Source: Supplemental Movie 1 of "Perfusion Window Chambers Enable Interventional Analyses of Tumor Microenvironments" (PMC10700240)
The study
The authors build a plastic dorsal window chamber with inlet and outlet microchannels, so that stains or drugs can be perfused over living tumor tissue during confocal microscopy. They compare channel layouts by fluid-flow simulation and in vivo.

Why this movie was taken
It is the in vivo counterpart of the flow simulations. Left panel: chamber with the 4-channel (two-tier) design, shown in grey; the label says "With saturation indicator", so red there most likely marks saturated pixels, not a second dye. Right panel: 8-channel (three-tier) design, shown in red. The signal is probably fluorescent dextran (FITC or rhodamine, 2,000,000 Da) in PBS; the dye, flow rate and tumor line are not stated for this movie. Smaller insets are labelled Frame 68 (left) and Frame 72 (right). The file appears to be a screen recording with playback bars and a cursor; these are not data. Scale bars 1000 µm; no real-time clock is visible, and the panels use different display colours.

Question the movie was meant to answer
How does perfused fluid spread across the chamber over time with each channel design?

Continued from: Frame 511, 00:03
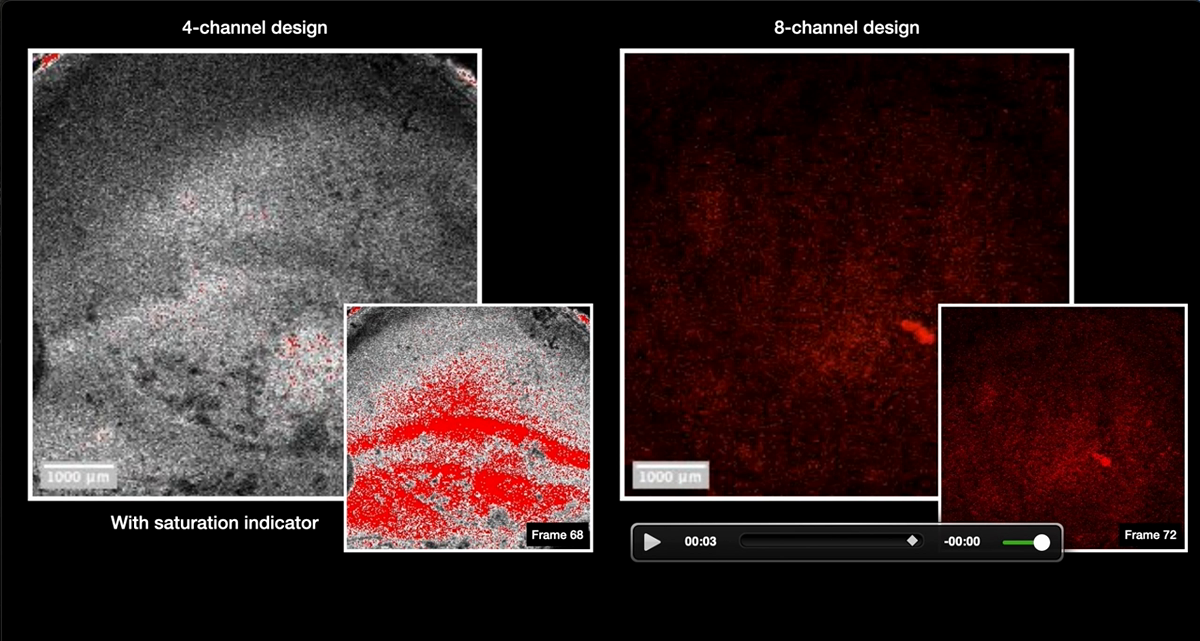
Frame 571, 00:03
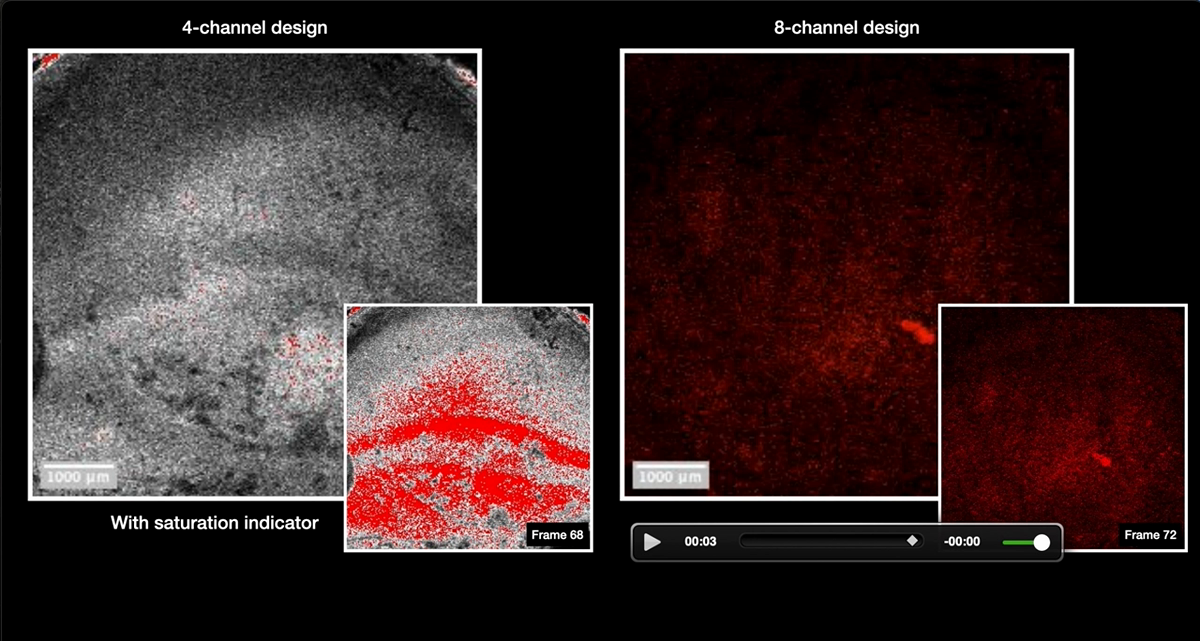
Neither chamber changes over this interval: both clips have ended, so the stillness says nothing about whether perfusion stopped or whether the tissue is still releasing tracer. In the 4-channel chamber the speckled, partly saturated pocket and the mottled tissue beside it keep their outlines, and in the 8-channel chamber the compact streak and faint central glow are equally fixed.

These end states leave open whether the remaining signal is autofluorescence, dye held in slow-flow crevices, or tracer that entered the tumor; only a longer washout or imaging in depth could separate them. The 8-channel remnant resembles that tissue's own starting pattern, so little of it need be newly retained dye. The 4-channel pocket differs from the central oval seen at its start, making trapped tracer more likely there, though a focus shift could also have exposed it.

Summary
Living tumor tissue lies beneath a thin fluid layer fed by side channels, so perfusate reaches its exposed face without passing through blood vessels. The tracer is probably very large dextran, and its spread over millimetres is too rapid for diffusion unless frames are hours apart. In the study's Supplemental Movie 2, labelled as 30 min, one perfused dye replaces another over most of the tissue in about a minute, so flow is the likely carrier here too. Times below are playback times, not experimental times.

In the 4-channel chamber, weak initial signal rearranges at 00:00, then a tracer tongue sweeps in from one side. By about 00:01 tracer covers nearly the whole tissue. Clearance then opens unevenly, leaving a tapering band and a lower pool. Around 00:02 signal rebounds twice before falling by 00:03, leaving a speckled pocket.

In the 8-channel chamber, the tissue dims, then tracer enters as a gradient and an arched stream at 00:00. It covers almost everything by 00:00–00:01. Washout follows an arc at 00:01, then reaches the centre. Two smaller rises interrupt it around 00:02; by 00:03 little remains beyond the tissue's starting pattern. Cellular uptake is not shown.

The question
Partly. Both designs carry fluid across nearly the whole visible tissue, then largely clear it, with slow regions in each. With 4 channels, a directional tongue fills the mottled lower tissue last, and the 00:01 frame shows that area still saturated while the upper tissue has cleared. With 8 channels, entry also favours one side, but the 00:00 frame shows nearly complete coverage and the 00:01 frame a broad central pool with a faster-clearing arc. Coverage looks smoother with 8 channels, but both washouts are interrupted, and clipping, different displays, unknown flow rates and one clip per design prevent ranking them. The Frame 68 and Frame 72 insets both record rebounds, not steady washout, so they are poor single measures of clearance. Tissue shape and focus may also contribute.

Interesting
1. The lower tissue under 4 channels fills late and clears late. Raised tissue probably narrows the fluid gap, so tumor shape could set local drug exposure. I am moderately confident. Map tissue height with z-stacks and compare filling times, including in a chamber holding a flat gel.

2. Signal rebounds twice in each chamber, around 00:02 in both clips, after the 4-channel pattern nearly freezes and the 8-channel loss slows. The shared timing suggests a protocol step, such as a stop and restart of flow or repeated pulses, though equal frame intervals are not known. In the 8-channel chamber the second rise refills the arc that cleared fastest, which favours dye carried by flow; focus may contribute to the first. The rebounds are clear, their cause uncertain. Record inlet pressure and flow, and track beads alongside a fixed focal reference.

3. Remnants persist at the end. The 4-channel pocket may be trapped dye, with moderate confidence, or tracer entering the tumor, with low confidence. The 8-channel streak was present before the bolus, so it is probably a fixed object or older dye. Extend washout, image in depth with unsaturated settings, compare dextran sizes, and acquire a dye-free baseline.

